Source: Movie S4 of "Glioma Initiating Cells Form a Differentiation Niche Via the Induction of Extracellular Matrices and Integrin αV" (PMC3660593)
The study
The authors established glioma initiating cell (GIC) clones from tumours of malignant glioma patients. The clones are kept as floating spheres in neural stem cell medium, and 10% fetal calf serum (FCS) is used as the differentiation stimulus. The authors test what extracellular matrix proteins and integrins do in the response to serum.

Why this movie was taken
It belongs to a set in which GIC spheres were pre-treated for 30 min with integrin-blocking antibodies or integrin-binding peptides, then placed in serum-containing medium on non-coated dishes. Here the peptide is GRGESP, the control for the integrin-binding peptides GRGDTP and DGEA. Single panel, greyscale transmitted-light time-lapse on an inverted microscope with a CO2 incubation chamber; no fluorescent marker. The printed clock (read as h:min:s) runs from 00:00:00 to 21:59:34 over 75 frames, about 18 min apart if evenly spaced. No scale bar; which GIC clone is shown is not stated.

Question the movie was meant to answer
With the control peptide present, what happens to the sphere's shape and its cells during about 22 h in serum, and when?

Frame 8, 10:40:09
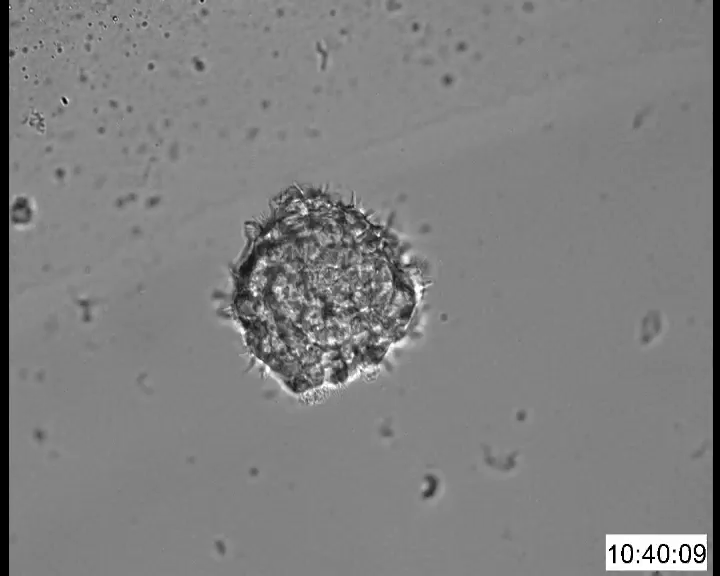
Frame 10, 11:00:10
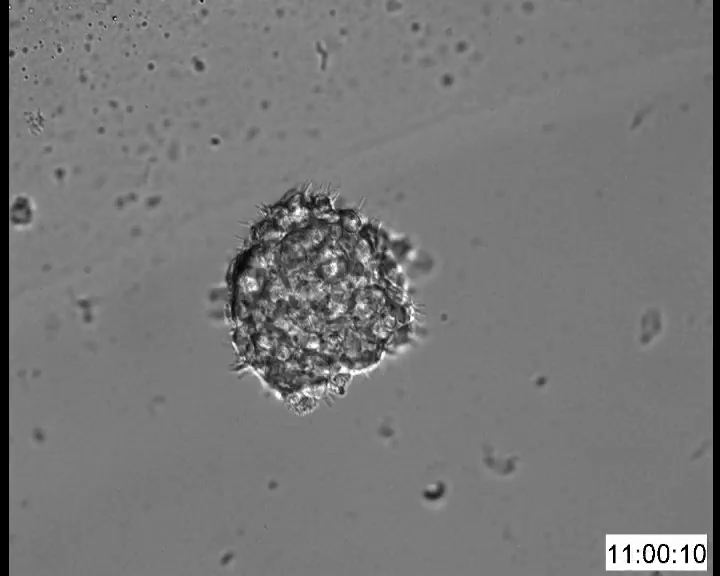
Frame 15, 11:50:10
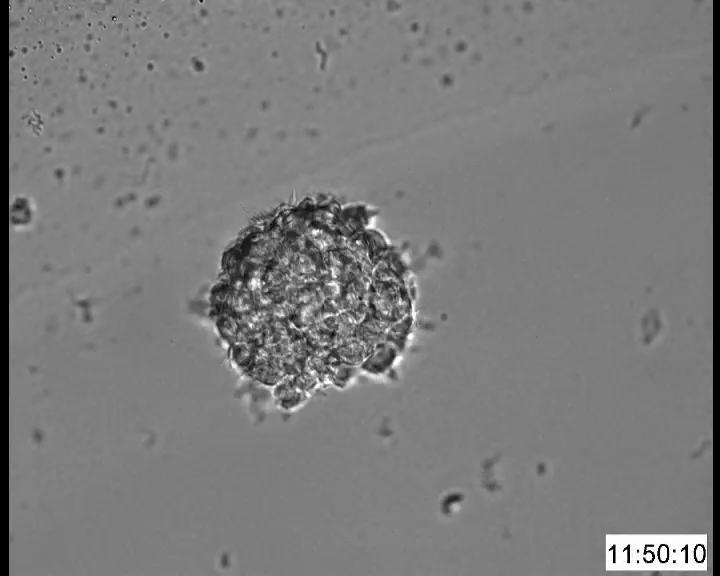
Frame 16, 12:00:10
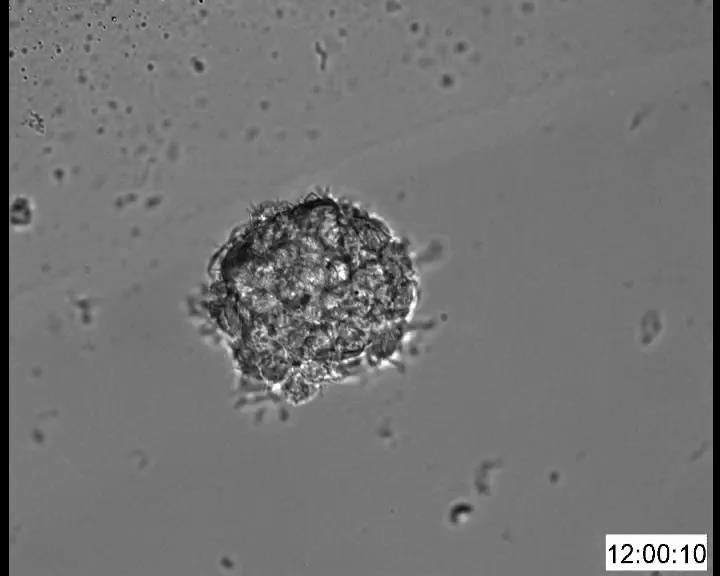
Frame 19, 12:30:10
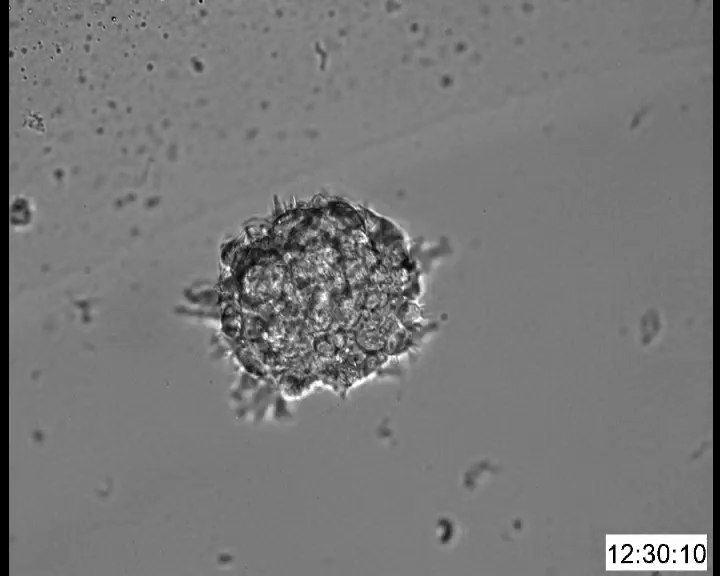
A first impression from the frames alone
The sites of the first basal processes predict where the four arms later form. Seen: blurred basal processes are present on the left and upper-right flanks from about 10:30. By about 12:00 they also lie beside the lower clump and on the right flank. These four sectors become the four multicellular arms present at 22 h. The top edge, which gains processes only from about 14:00, spreads as a short fringe or sheet and never makes a long arm, and the lower-right edge stays a short fringe. Inference: early footholds may bias later traction and recruit followers, so a sphere with no obvious radial asymmetry breaks into a few streams rather than an even halo. Early adhesion, local matrix deposition, or tension from existing arms holding back neighbouring sectors could each do this. The notes follow the sectors one by one but do not test whether early position predicts final geometry.

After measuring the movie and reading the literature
Later cell arms grow where outgrowth already began
In four of four glioma spheres that spread, the sectors sticking out early tended to become the later cell arms hours afterwards (15 of 17 early outgrowths, 11 expected by chance), but the very first processes foretold the arms in only one of the four, and no test of cause was possible.

A glioma sphere placed in serum settles, puts out processes at its base and by 17-22 h is drawn into four multicellular arms. The first reader proposed that the first basal processes predict those arms.

The strict form fails or cannot be shown. In the main movie, 6 of 7 processes visible at 10:30-10:50 lie near a later arm, but the arm windows cover 45% of the circle (p 0.16), and one process at lower right came to nothing. Across four spreading spheres the first-foot frame predicted later growth in one. True first contact fell in the sparsely filmed hours. The lower-left sector started last and grew longest.

A looser form holds. Once outgrowth is clearly visible (11:40 in the main movie), the outline foretells the outline at 17:39 (r 0.69, p 0.006). The top flank stays a fringe of at most 158 px while arms reach 265-345 px. S1, S2 and S5 behave alike: r 0.62, 0.72 and 0.50 over 5-8 h. In total 15 of 17 early outgrowths match a later peak against 11.1 by chance (p 0.033), yet 7 of 23 later peaks had no early partner. In S2 an early process at 194 degrees is overtaken by a later arm near 152.

I added a test that removes the static outline: does early outgrowth predict how much a sector grows later? The correlation is positive in four of four spheres and below p 0.05 in two (combined p 0.00025). Frames were chosen after the curves were seen, and peak matching depends on threshold, so these values are indicative. The early-to-late correlation is near the product of its two steps, as plain persistence predicts. Floating-sphere outlines gave 1 of 14 tests below 0.05.

The cheapest account is persistence: cells that gain the dish keep advancing and neighbours follow. A lasting dish cue would look similar; the main dish has a faint band beside the poorly spreading flank. Tension is suggested by concave edges between arms, but force, matrix and removal of a foot are untested and cannot be tested here. Spheres treated with alphaV antibody or RGD peptide make no arms, as the authors report, and so cannot test the claim.

The paper gives 0 h and 24 h stills and says nothing about sectors. Primary glioblastoma spheroids in gel were already described with few asymmetric first exits and a pattern that later only enhances; leader sites prepared in advance are known in epithelia. What remains is a modest measured persistence in four spheres.

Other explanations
These can act together, so they do not sum to one.
1. Early feet causally decide the geometry (matrix, traction, recruitment): about 20% to contribute. For: later growth follows early outgrowth; paper reports fibronectin production and alphaV dependence. Against: the first-foot frame predicts growth in 1 of 4; onset order does not match final length; failed feet and late arms. Deciding test (ablation) not possible.
2. Tension from arms restraining neighbours: about 20%. For: concave edges between arms at frames 58-66. Against: seen only after arms exist; no force data.
3. Dish heterogeneity, a lasting local cue: about 20%. For: main has a faint diagonal band and debris beside its poorly spreading flank; the long axis is 22-28 degrees; a lasting cue would also give persistence and growth. Against: S1, S2 and S5, without an obvious band, make arms. Band angle not measured.
4. Visibility under the overhang shapes the early ranking: about 20%. For: focus above the dish until frame 50. Against: in S5, in near-dish focus, basal feet are seen to become arms.
5. Pre-set shape of the floating sphere: under 10%; 1 of 14 outlines had p below 0.05 (S2 frame 4, r 0.32, p 0.01), two more were 0.08 and 0.13. Cell identity not tested.
6. Chance: under 10% for the persistence; cannot be excluded for the first feet in main.

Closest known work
Nearest, opened in passages: PMC6212459: primary glioblastoma spheroids in an ECM-like 3D substrate; a few cells exit asymmetrically, then collective cohesive invasion, and the final pattern 'appears unaltered, but still enhanced'. Same: few asymmetric first exits and a pattern that then persists. Differs: 3D, up to 12 days, sheet-like, no angular test in the passages read. Left as new: only a measured angular persistence on uncoated plastic in four spheres.
PMC6110746, opened in passages: in epithelial monolayers traction and stress rise behind future leaders before they protrude, and a leader blocks others within the force length. Same idea of early sites and spacing; forces measured there, not here.
Not opened, abstract openings only: PMC10760762, PMC6304124, PMC13568528, PMC11285874; leader-led elongation, fingering models, aggregate spreading; no angular claim seen.

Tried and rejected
First segmentation (25 px background) gave a wide halo and merged debris; replaced. The new outline still has a halo, fails in S1's last frames and merges with neighbours late in S2, so endpoints are frames 49, 44, 41 and 79. Peak matching depends on threshold: main 20 px p 0.62, 30 px p 0.36, 40 px p 0.028; S1 0.028, 0.044, 0.194; S2 0.044 at all three; S5 0.43, 0.61, 0.078. The 15/17 total used 40 px peaks for main, S1 and S2 but 30 px peaks (frame 25) for S5, whose 40 px onset is very late; S5's onset outlines gave r 0.25 and -0.03, against the reading. A test of whether the sphere body turns over fixed feet failed: core match 0.17-0.37, no claim. First version of that script crashed.

